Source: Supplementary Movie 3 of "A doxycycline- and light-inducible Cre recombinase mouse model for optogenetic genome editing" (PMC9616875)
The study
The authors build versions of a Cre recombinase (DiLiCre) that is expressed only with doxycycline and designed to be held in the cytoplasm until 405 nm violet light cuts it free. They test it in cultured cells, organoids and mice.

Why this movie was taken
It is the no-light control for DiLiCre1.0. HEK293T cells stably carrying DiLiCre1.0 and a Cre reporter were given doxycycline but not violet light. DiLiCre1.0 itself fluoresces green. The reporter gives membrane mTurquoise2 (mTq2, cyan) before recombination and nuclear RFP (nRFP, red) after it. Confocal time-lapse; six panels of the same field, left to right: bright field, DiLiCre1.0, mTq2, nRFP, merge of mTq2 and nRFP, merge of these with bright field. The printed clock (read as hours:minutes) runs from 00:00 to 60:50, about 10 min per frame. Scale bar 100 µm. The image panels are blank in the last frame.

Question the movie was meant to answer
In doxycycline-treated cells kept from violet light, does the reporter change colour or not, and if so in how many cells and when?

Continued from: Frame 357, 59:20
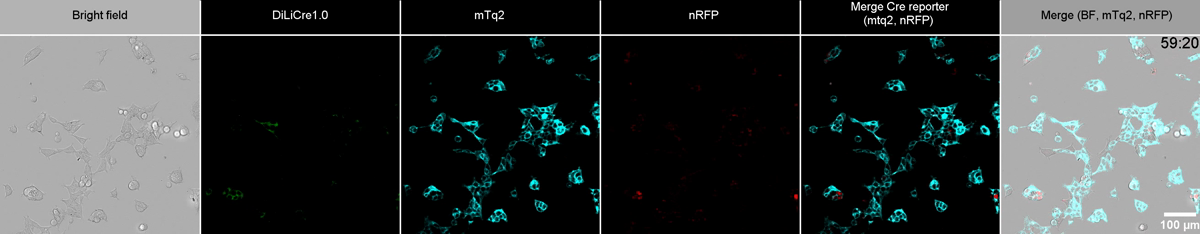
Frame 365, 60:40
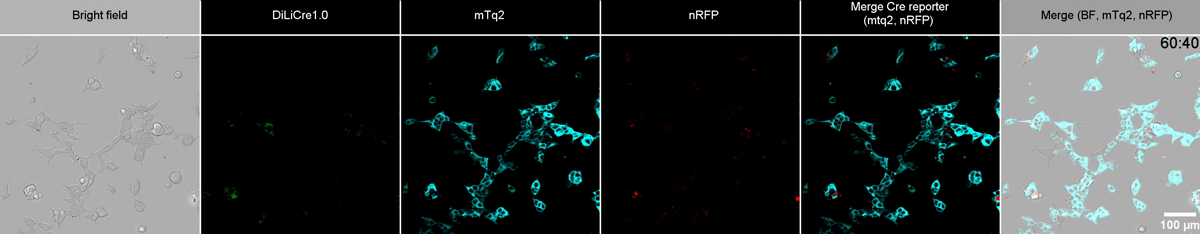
The bright cells re-spread and rebuild the bridge they had just lost. The row of round, refractile cells between the bright group and its lone cell flattens as mTq2-lined compartments appear there at 59:50. These reach the lone cell by 60:10 and the bright group by 60:30, forming a continuous arm. Those cells were therefore probably rounded above the focal plane, in mitosis or brief detachment, rather than dying as I suggested. The hole in the large cluster partly narrows but stays open.

nRFP persists as small spots in the large cluster beside the bright group, still a plausible late recombination. The lower-right signal stays compact and saturated. The lower-left one weakens by about a third as its cells round up, but its spots still lie on an mTq2-poor side of the group. A speck below the cluster comes and goes with overlapping mTq2 signal, as debris would.

After about 60 hours, most cells retain mTq2 and only a few small groups are credible nRFP candidates, so dark leak looks rare but not absent. DiLiCre1.0 stands at less than a fifth of its starting signal, mostly in the lower-left and mid-left cells, so most cells were a weaker test of confinement later on.

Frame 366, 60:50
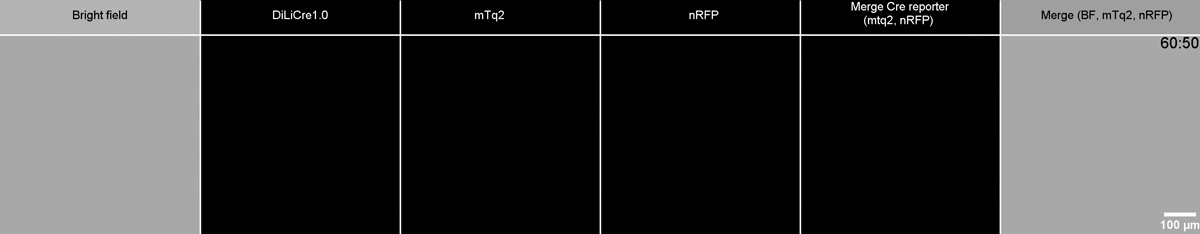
No biological change can be read from this last step: the image panels, bright field included, are blank, so acquisition or export ended here and the cells did not die, detach or lose mTq2. Membrane protein could not vanish from every cell in ten minutes, and Cre would not erase the cells themselves.

The 60:40 frame therefore stands as the endpoint. The cells there still form an mTq2-outlined network with scattered nRFP. The most credible recombinants are the lower-left spots, which grew over many hours and lie beside weakened mTq2, the long-lived upper-left spots, and a bright nucleus-sized signal at the lower-right edge. Since recombination is permanent and inherited, an early, widespread leak should have left far more, so DiLiCre1.0 was well confined in most cells without violet light, with rare leak. Retained mTq2 does not by itself exclude recombination: in the authors' illuminated HEK293T movie, mTq2 still surrounds nRFP nuclei for tens of hours. Those cells do switch, with about eight bright nuclei by 58 hours against one or two here, if display settings are comparable. Uneven, fading DiLiCre1.0 means that not every dark cell tested confinement equally.

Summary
DiLiCre1.0 is a doxycycline-induced Cre meant to stay in the cytoplasm until violet light cleaves it free. Freed Cre would enter the nucleus and permanently switch the reporter from mTq2 to nRFP. At 00:00, DiLiCre1.0 is present but uneven, and nearly all cells carry mTq2. Over the next 60 hours the HEK293T cells multiply, spread and repeatedly join and part, while most keep mTq2. DiLiCre1.0 signal falls to about 8% of its start by 25:00 to 28:00, then partly recovers to under a fifth, mainly in lower-left and later mid-left cells. Of the two early nRFP signals, one belongs to a round cell lost abruptly between 06:10 and 06:20, and the other stays fixed like debris. Cell-associated nRFP is present in the upper-left from about 04:00 to 06:00 and rises until about 24:00. It appears in a lower-left cell by 10:20 and, very dimly, in a mid-left pair of spots from about 16:00. The lower-left signal roughly triples between 40:00 and 58:00, and mTq2 beside it falls late. A bright nucleus-sized signal enters at the right edge at 50:00 and dominates after 58:00. The blank 60:50 frame carries no biological information.

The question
Most cells do not change colour without violet light. A few small groups do become nRFP candidates: upper-left from about 04:00 to 06:00, lower-left from about 10:20, mid-left from about 16:00, an upper-cluster patch from about 26:00, and a right-edge cell from 50:00. Dimmer points in the large cluster multiply from about 42:00, but at 50:10 a rise in image background exaggerates them. I would not give a cell count, because spots are small and enter and leave focus or the field. The earliest nRFP implies Cre release around or before filming began, since nRFP in the illuminated HEK293T movie becomes clear only at about 8 to 10 hours. That movie reaches about eight bright nuclei by 58 hours, against one or two here by the same measure, if display settings are comparable. So the answer is no widespread switching, with rare, slow leak likely. Fading DiLiCre1.0 weakens the late test.

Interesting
DiLiCre1.0 signal falls early, then returns in some cells. Bleaching, dilution, silencing or cleavage by the imaging light could cause the fall. It also falls outside the lit patch in the illuminated movie, so the violet pulse is not needed. If the green domain is PhoCl-like, cleavage changes its fluorescence from green toward red [PMC11009104]. Comparing unimaged wells and immunoblotting for full-length and cleaved protein would separate these.

nRFP in the DiLiCre1.0-rich lower-left cells sits where DiLiCre1.0 is weak, as a nucleus would, and early cells with the brightest DiLiCre1.0 show almost no nRFP, so spillover is unlikely. This suggests dose-dependent leak, with moderate confidence, though mid-left nRFP persisted while DiLiCre1.0 was undetectable. Sorting cells by DiLiCre1.0 level, PCR of the recombined locus, and no-doxycycline and Cre-free controls would test it.

Cells with brighter mTq2 repeatedly join and leave dimmer neighbours, notably around 38:30, 50:10 and 59:20. Lineages may differ in reporter expression and perhaps in contractility or adhesion. The rearrangement is clear, but a link to mTq2 level is speculative, since one group is involved. Mixing sorted bright and dim clones, with and without myosin inhibition, would test it.

